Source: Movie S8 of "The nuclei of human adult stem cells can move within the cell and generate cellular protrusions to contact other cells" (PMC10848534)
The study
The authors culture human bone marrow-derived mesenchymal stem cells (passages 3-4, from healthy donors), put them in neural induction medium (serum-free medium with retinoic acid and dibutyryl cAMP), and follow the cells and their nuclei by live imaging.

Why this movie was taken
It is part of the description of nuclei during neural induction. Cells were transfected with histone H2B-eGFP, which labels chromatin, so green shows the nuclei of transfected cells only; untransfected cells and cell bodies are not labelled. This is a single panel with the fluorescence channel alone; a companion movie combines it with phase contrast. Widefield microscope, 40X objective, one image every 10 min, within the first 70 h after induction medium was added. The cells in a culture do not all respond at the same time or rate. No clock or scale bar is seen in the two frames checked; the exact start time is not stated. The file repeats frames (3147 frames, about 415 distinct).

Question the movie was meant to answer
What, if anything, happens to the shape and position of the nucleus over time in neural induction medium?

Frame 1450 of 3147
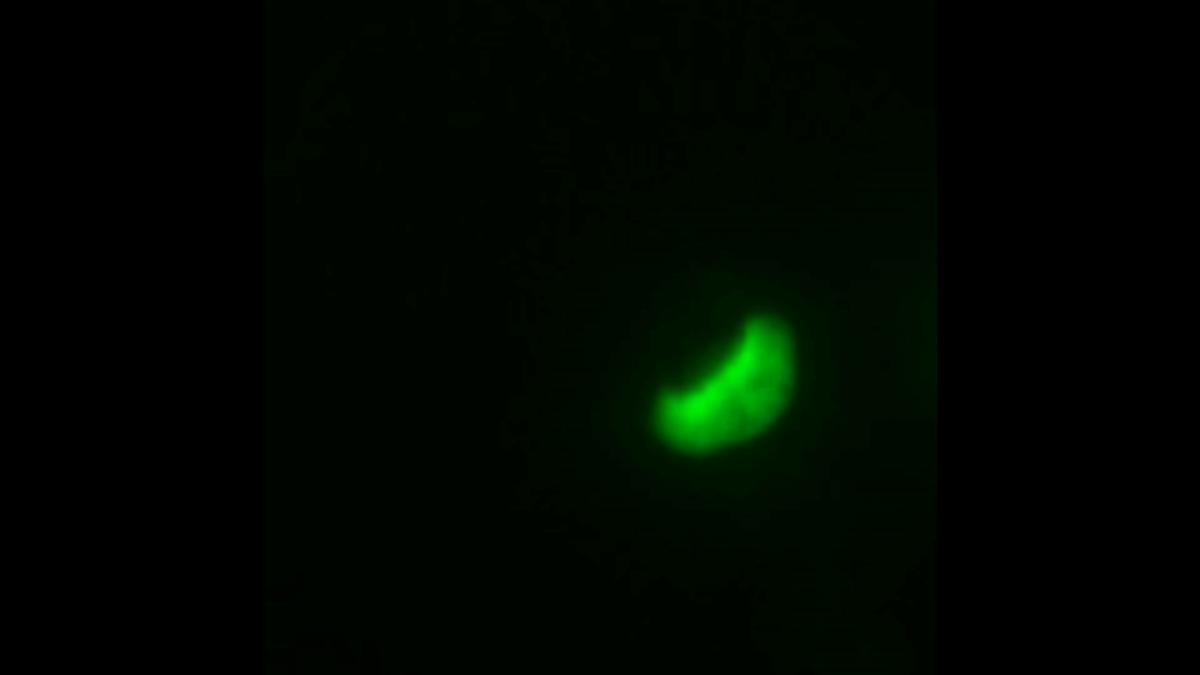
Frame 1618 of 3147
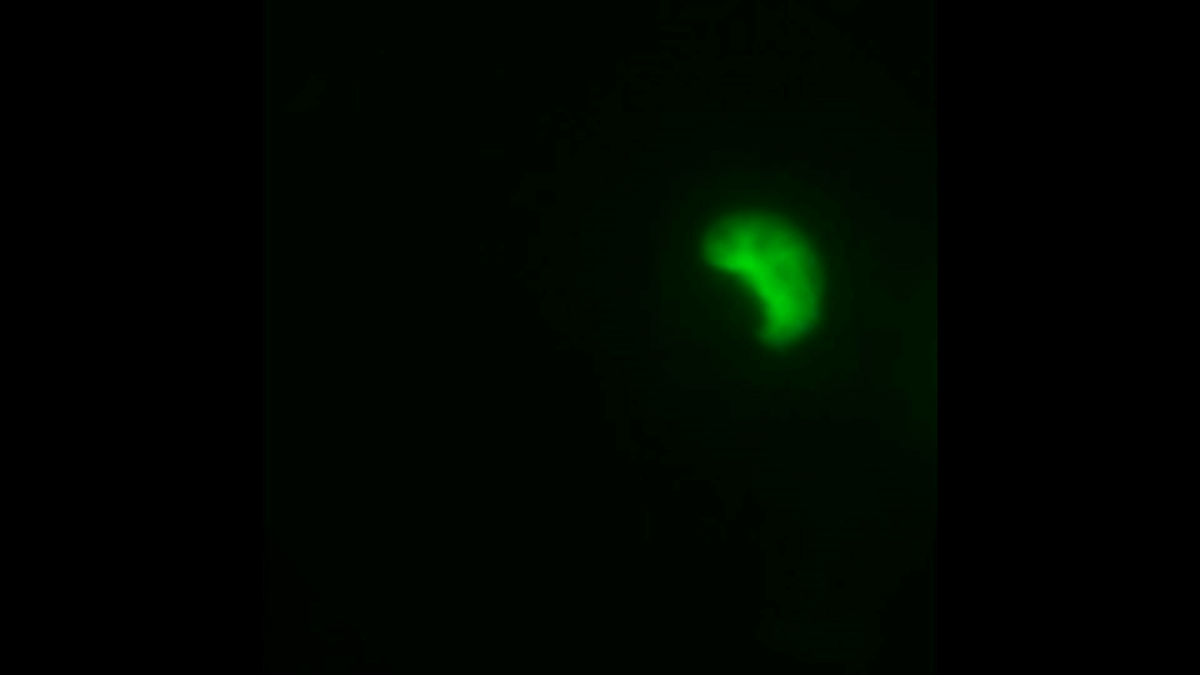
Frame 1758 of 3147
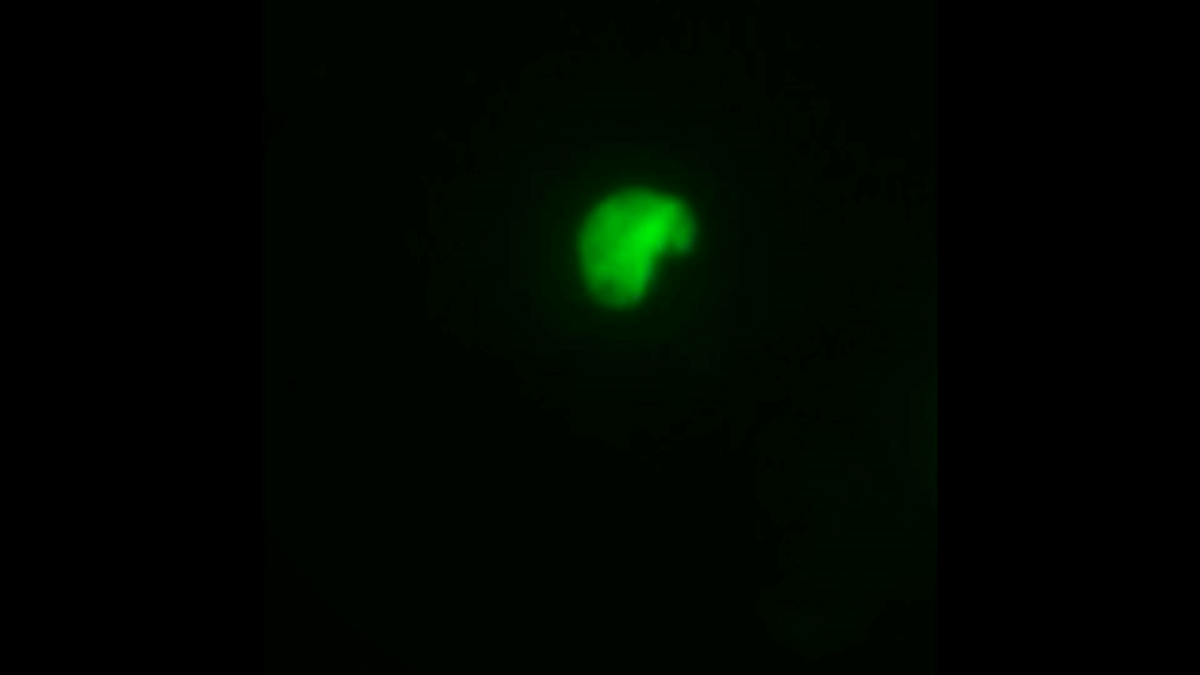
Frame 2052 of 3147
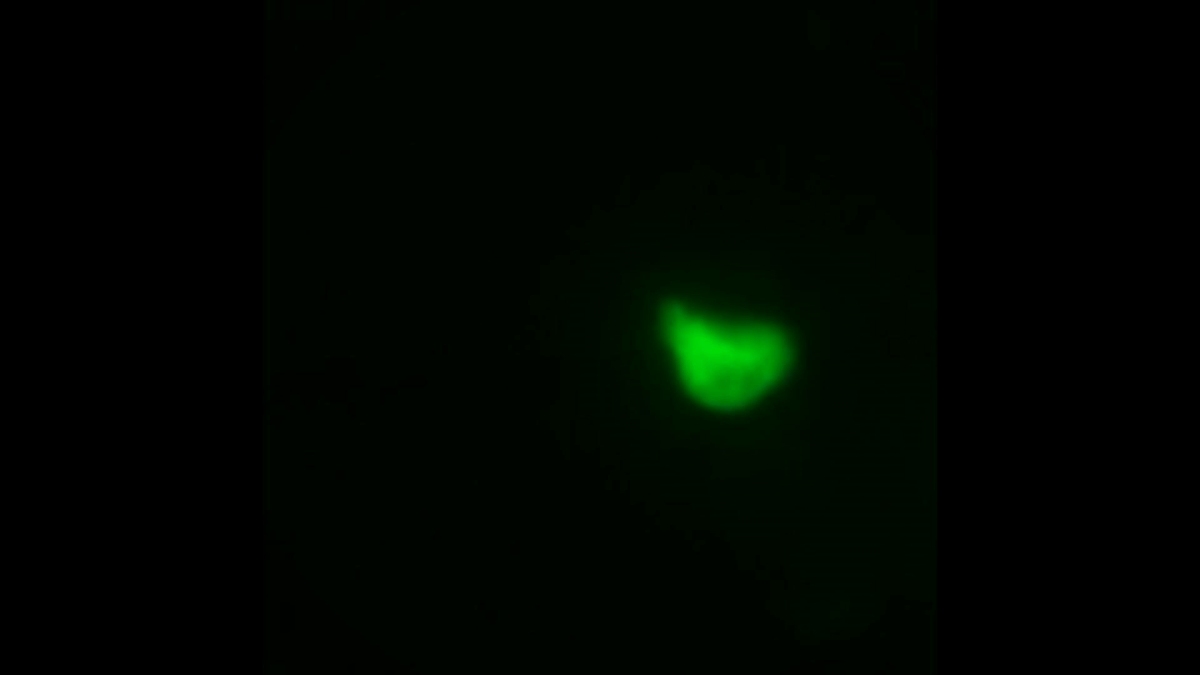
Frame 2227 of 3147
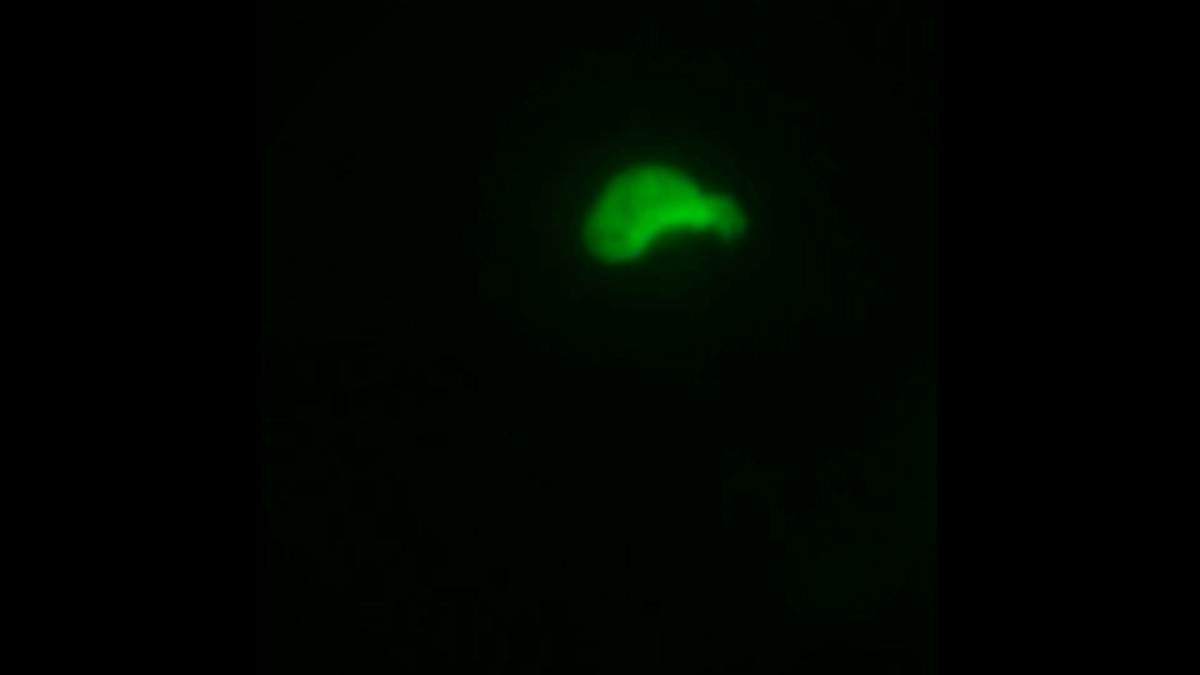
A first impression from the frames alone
The curved swings all run the same way and add up to more than two turns. The notes treat each swing separately. Put in order, the hollow and the nuclear position run from one side to the opposite side and round again in a single sense, counterclockwise as displayed. I estimate a little over 800 degrees in about 27 h by frame count. Apart from small rocking and one mostly undone step, no sampled swing between these frames goes the other way. Independent random dashes around a round cell should reverse often. A persistent sense implies memory of direction, for example a lasting asymmetry in microtubules, cortical flow or nuclear attachment. Intrinsic actin chirality is a further possibility. The second turn also looks faster than the first (roughly 9 h against 14 h). One cell cannot show a population bias, and the optics could mirror the true sense.

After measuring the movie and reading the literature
Crescent nucleus circles its rounded cell one way
In 2 of 5 filmed stem cells in neural induction medium, the off-centre nucleus kept circling the rounded cell in one direction for many hours, counterclockwise about two and a half times in this movie and clockwise in the other; what drives it, and whether the rest of the cell contents turn too, is not settled.

When this mesenchymal stem cell rounds up, its nucleus is pushed aside and bends into a crescent whose hollow faces the cytoplasm. The first reader proposed that the later swings form one continuous one-way journey. That is correct for this cell. Between frames 1450 and 2671, about 27 h, the hollow turned 867-874 degrees and the nuclear position 879, counterclockwise as displayed. At 10-min resolution 61 of 167 steps go backward, but setbacks stayed below 50 degrees and were recovered; 13 of 13 two-hour bins went forward (P=0.0002, optimistic because the window was chosen afterwards). A 70-degree opposite swing precedes the run, and a stall beside a neighbour ends it.

A sustained orbit was found in 2 of 5 independent cells. The second, in Movie S4, ran clockwise by 611 degrees in about 18 h, with a stall and 3 of 18 hourly bins backward. S11 and S14 showed none in the phases measured, by a different shape measure; S3 was only viewed. Fig. S3B stills suggest one more clockwise turn. With one tracked cell each way and image orientation uncalibrated, a shared chirality looks unlikely but is not excluded.

What turns is unsettled. The authors argue that the cell body does not rotate because projections stay in place, but fixed projections do not show that the contents are still. In S4 a granule cluster moved 173 degrees clockwise while the nucleus moved 222, and texture preferred same-sense over reverse rotation in 9 of 10 large steps at 10 min. Yet zero rotation beat same-sense in 7 of those 10, the preference vanished at 30 min, the cluster briefly went backward, and the tracker was biased to stay opposite the nucleus. In the main cell the test failed. Partial co-rotation is thus a suggestion from one cell. The cause is untested: nothing here separates microtubule pulling, cortical flow or outside steering, and angles were not measured about the phase-contrast centre.

The source paper displays the orbit in Fig. 4 without describing its sense, persistence or number of turns in the passages read. The group's earlier paper already said a kidney-shaped nucleus moves 'around the cell'. Persistent rotation of nucleus with cytoplasm is known in Caco-2 cells, always clockwise and dependent on actin and myosin II. What is left as new is the measured persistence in this system and opposite senses in two cells: a new case of a known kind. Labelled mitochondria or surface beads, imaged every minute in many cells of known orientation, would settle it.

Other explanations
1) Nucleus travels through largely stationary cytoplasm, with directional memory (first reader; the paper's 'movement within the cell'): about 35%. For: fixed projections; zero rotation matches cytoplasm as well as or better than same-sense at 10 min; nothing co-rotating was shown in S8. Against: the S4 granule cluster, which moved via the left side toward the top in frames 571-633. 
2) Shared intrinsic chirality: about 7%. Against: one tracked cell each way, plus clockwise stills in Fig. S3B. For: n is 2 tracked cells, so a bias cannot be excluded, and image orientation is uncalibrated. 
3) Steering by neighbours or the substrate ridge: about 6%. A neighbour lies below and the orbit stops when another is at upper left; untested. 
4) Memoryless dashes that ran one way by chance: about 5%. Against: 13 of 13 two-hour bins; a long run in a second cell. For: post hoc window, two other cells without orbits. 
5) Artefact (drift, splicing, angle ambiguity): about 2%. Ridge and neighbours hold position, and no step exceeds 90 deg.

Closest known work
Nearest, PMC12387757 (opened at passages): isolated Caco-2 cells; nucleus and cytoplasm rotate together clockwise, about 50 deg/h for over 8 h, dependent on actin and myosin II, no counterclockwise cell; it also cites nuclear rotation in fibroblasts (HFF) and zebrafish melanophores. Same: persistent one-way nuclear rotation in single cells. Different: spread epithelial cells with one shared sense. PMC9712539 (opened at passages), same cell system: a kidney-shaped nucleus 'began to move rapidly around the cell'; no angle or sense found for the words searched. PMC10848534 is the source (opened). PMC10942803 (abstract only, not opened): chirality bias of C2C12 myoblasts. What is left as new: the measured turn count and persistence in this cell system, and opposite displayed senses in two cells.

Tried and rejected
Rotational cross-correlation of cytoplasm in S7 (S8's cell): no usable signal; best angle uncorrelated with nuclear angle (r=-0.02); same-sense 0.11, zero 0.13, same beats zero in 43% of 51 large steps, a count that includes steps with no valid match. By-eye granule following in S7 failed. The same test in S4 was mixed (numbers under best explanation). S4 itself is not a steady run: it stalls from about frame 95 to 300 (-277 to -353 deg) with a setback of about 41 deg near frames 177-233, and 3 of 18 hourly bins go backward. A fixed-centre estimate in S4 gave about -690 deg against -611 with fitted centres, so the total depends on the centre. S11 tail direction swings back and forth with no one-way run (net +65 deg); S14 stays within about 70 deg after the tail forms, and its apparent 340 deg change at the start was discarded as an unreliable shape measure. Tail direction is a different measure from hollow angle, so these negatives are not strictly like for like.

